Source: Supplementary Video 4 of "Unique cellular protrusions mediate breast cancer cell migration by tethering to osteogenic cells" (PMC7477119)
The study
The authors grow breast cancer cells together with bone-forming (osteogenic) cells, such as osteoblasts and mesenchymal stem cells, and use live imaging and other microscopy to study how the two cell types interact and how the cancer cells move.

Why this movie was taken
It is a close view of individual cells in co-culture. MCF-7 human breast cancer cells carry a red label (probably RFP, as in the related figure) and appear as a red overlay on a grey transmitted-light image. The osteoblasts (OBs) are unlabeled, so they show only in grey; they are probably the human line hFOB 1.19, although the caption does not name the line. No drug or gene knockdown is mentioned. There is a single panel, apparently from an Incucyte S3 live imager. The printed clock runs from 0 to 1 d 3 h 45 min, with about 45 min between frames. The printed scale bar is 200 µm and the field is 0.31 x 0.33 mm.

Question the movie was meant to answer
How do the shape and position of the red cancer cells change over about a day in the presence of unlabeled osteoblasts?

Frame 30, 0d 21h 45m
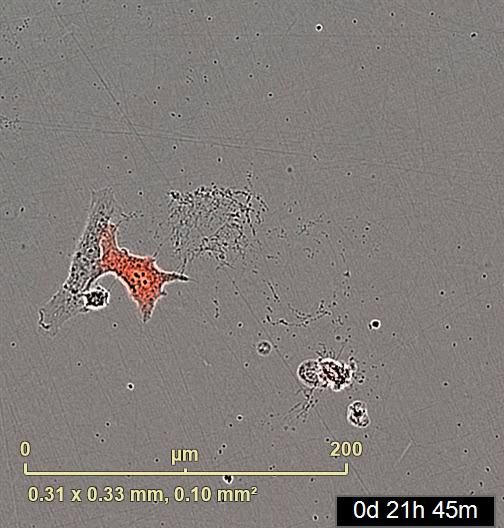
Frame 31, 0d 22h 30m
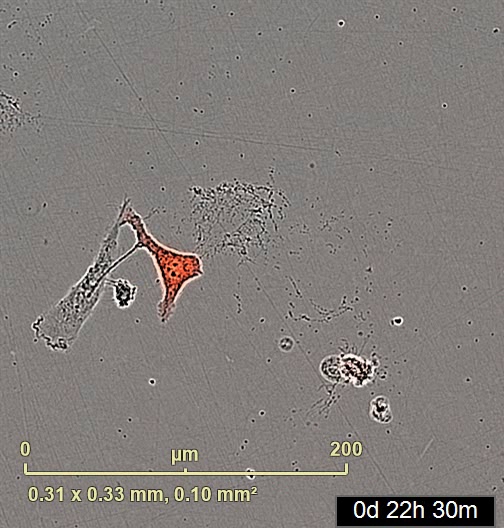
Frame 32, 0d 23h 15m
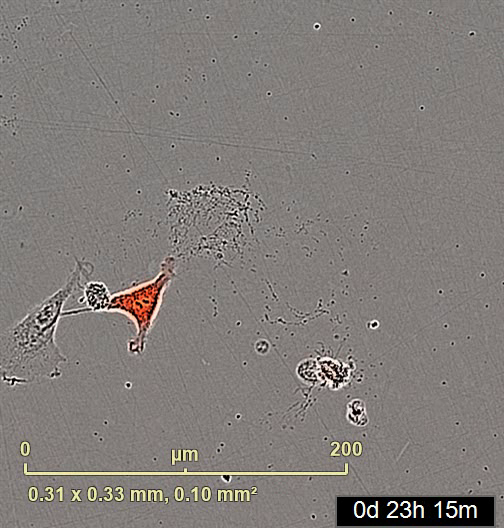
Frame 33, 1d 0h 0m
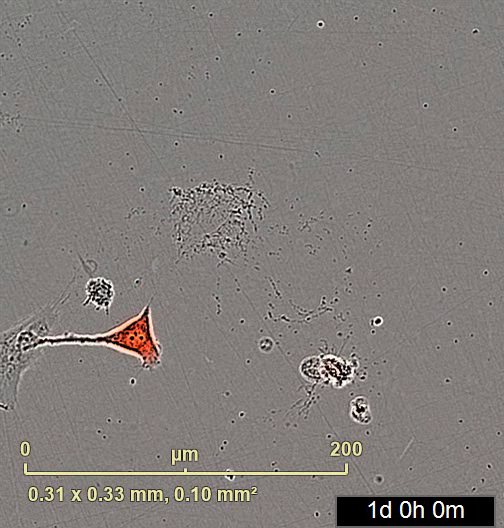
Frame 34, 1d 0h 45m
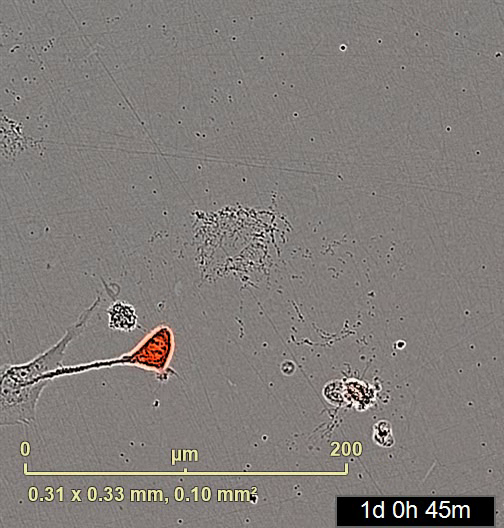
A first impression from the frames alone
Heterotypic strand survives a sideways sweep and thickens while it lengthens. Seen: a straight strand of about 25 µm appears as the cells part, swings about 35 µm sideways, clears the granular body, and reaches about 40 and then over 50 µm. Its root broadens into the cancer cell, faint label follows it, and a dark line continues over the osteoblast's body toward the nuclear region. A passively stretched thread should thin, so thickening suggests that the cancer cell feeds cytoplasm into it. Inference: an adhesive process pulled out and then reinforced, a retraction fibre turned into an arm, or an open membrane tube. No label was evident in the osteoblast, so transfer is not shown.

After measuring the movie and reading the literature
Cancer cell's tether to bone cell thickens once
In one cell, seen once, the thin strand linking a breast cancer cell to a crawling bone-forming cell looked about 1.4 times wider from one frame to the next and then lengthened by half with little or no thinning; the paper already describes the strand but not its change of width.

A strand joins a red MCF-7 cell to an unlabelled osteoblast from 22.5 h to 24.75 h. Whether the cancer cell feeds cytoplasm into it cannot be tested here: the strand's red is at background in three of four frames and marginal in the fourth, and frames are 45 minutes apart. Everything below rests on one strand.

The sweep and the lengthening are real. After correcting stage jumps of up to about 20 µm, the strand measures about 30, 29, 42 and 64 µm, and its midpoint shifts 31, 23 and 10 µm. The osteoblast-side end travels 22-26 µm each frame, so it is not fixed to the dish. In the last step the cancer-cell root moves only 2.8 µm: the osteoblast end does the pulling.

The thickening is one step. Width is 1.50 and 1.62 µm, then 2.31 and 2.31 µm. In the final interval length grows 1.5-fold; two width measures hold steady and halo spacing falls 11%, less than the 19% expected at fixed volume. These widths are soft: the thin strand is near the resolution limit and the thick one is clipped to black.

If the step is real growth, the likeliest source is the cancer cell. Video 3's red bulges along such a strand and Video 6's green cofilin in one show that these strands can hold cancer-cell material. Video 5 speaks against a rule: neither of two strands thickened, and one narrowed from 2.04 to 1.78 µm early in its lengthening. The cell's red area falls too, but mostly from a brief peak. A second arm may also have replaced the first, since frame 31 shows two connections and frame 32 hides the root.

The source paper owns the main event. Fig. 2b prints this cell, thin strand at 23.25 h and thick at 24.75 h, skipping 24.0 h. The text calls such strands dendritic spine-like structures drawn out by osteoblasts, with cadherin and connexin contacts and actin and cofilin inside. It does not mention change of width in the text I read. Adhesive tethers between 4T1 cells and thick and thin nanotubes are known. What remains new is one widening step in one tether, cause unknown.

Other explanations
1) Strand replacement: frame 31 shows two connections (thin strand, labelled arm), frame 32 hides the root, and frame 33 may show another arm. For: 45-min gap. Against: by eye the far end stays near the osteoblast nucleus. About 0.25, not excluded.
2) Optical: lift-off, rounding or focus alters phase contrast without added volume. For: clipping; Video 5's right strand darkens from 68 to 5 while width goes 1.78 to 1.59 µm, frames 42-45. Against: halo spacing widens 2.6 to 4.4 µm here. About 0.2.
3) Osteoblast-derived strand: osteoblast tail is 1.68 µm wide, similar to the thin strand, and red is at background. Against: root tapers into the red cell; comparable strands carry cancer-cell label in Videos 3 and 6. About 0.1.
4) Substrate retraction fibre or matrix: both ends sweep tens of µm up to frame 33. Under 0.05.
5) Open tube: untestable; no red in the osteoblast.
6) Division: round cell at frame 35, two bodies at 38; a possible cause of cell withdrawal, compatible with 1, 2 or the main reading.

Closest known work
Nearest: PMC7477119 (source, opened): same cell, same tether, drawn by the osteoblast, then co-migration. Left over: the widening step and the near-constant width on lengthening, neither described.
PMC5862898 (opened, passages): 4T1 tethers form as a cell pulls away while keeping adhesion; they extend and shorten. Same: asymmetric adhesive tether from one cell. Differs: homotypic; no thickening in the passages read.
PMC9030013 (opened, passages): thick nanotubes (>0.7 µm, tapered base) vs thin, and bulges moving along tubes. Same: tapered thick strand. Differs: classes in fixed cells, not one tube changing.
PMC13237313 (review, opened, passages): nanotubes formed by protrusion or cell dislodgement; thickness goes with filament content. Differs: no conversion over time in the passages read.
PMC7601615, PMC8727926: abstracts in search only.

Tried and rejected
Block phase correlation for drift disagreed with debris matching and was dropped. Darkness as thickness: clipped. Red as proof of cytoplasm: inside the random-line range. Label transfer: none; frame 38's 8.4 lies beside the overlying bright cell.
Thickening as a general rule, Video 5: right strand 2.04, 1.78, 1.72, 1.91, 1.78, 1.91, 1.78, 1.59 µm in frames 37 and 39-45, over hand-picked stretches of 13.5-31.9 µm that are not full strand lengths; left strand 1.46, 1.53, 1.46, 1.40 µm in frames 43-46 over 16.7-24.5 µm. No thickening; some narrowing. I therefore no longer count Video 5 as a clean repeat of lengthening at constant width, though its right strand over frames 39-44 is compatible with it.
Frames 38 and 39 are near-identical. Monoculture control unusable at its scale.

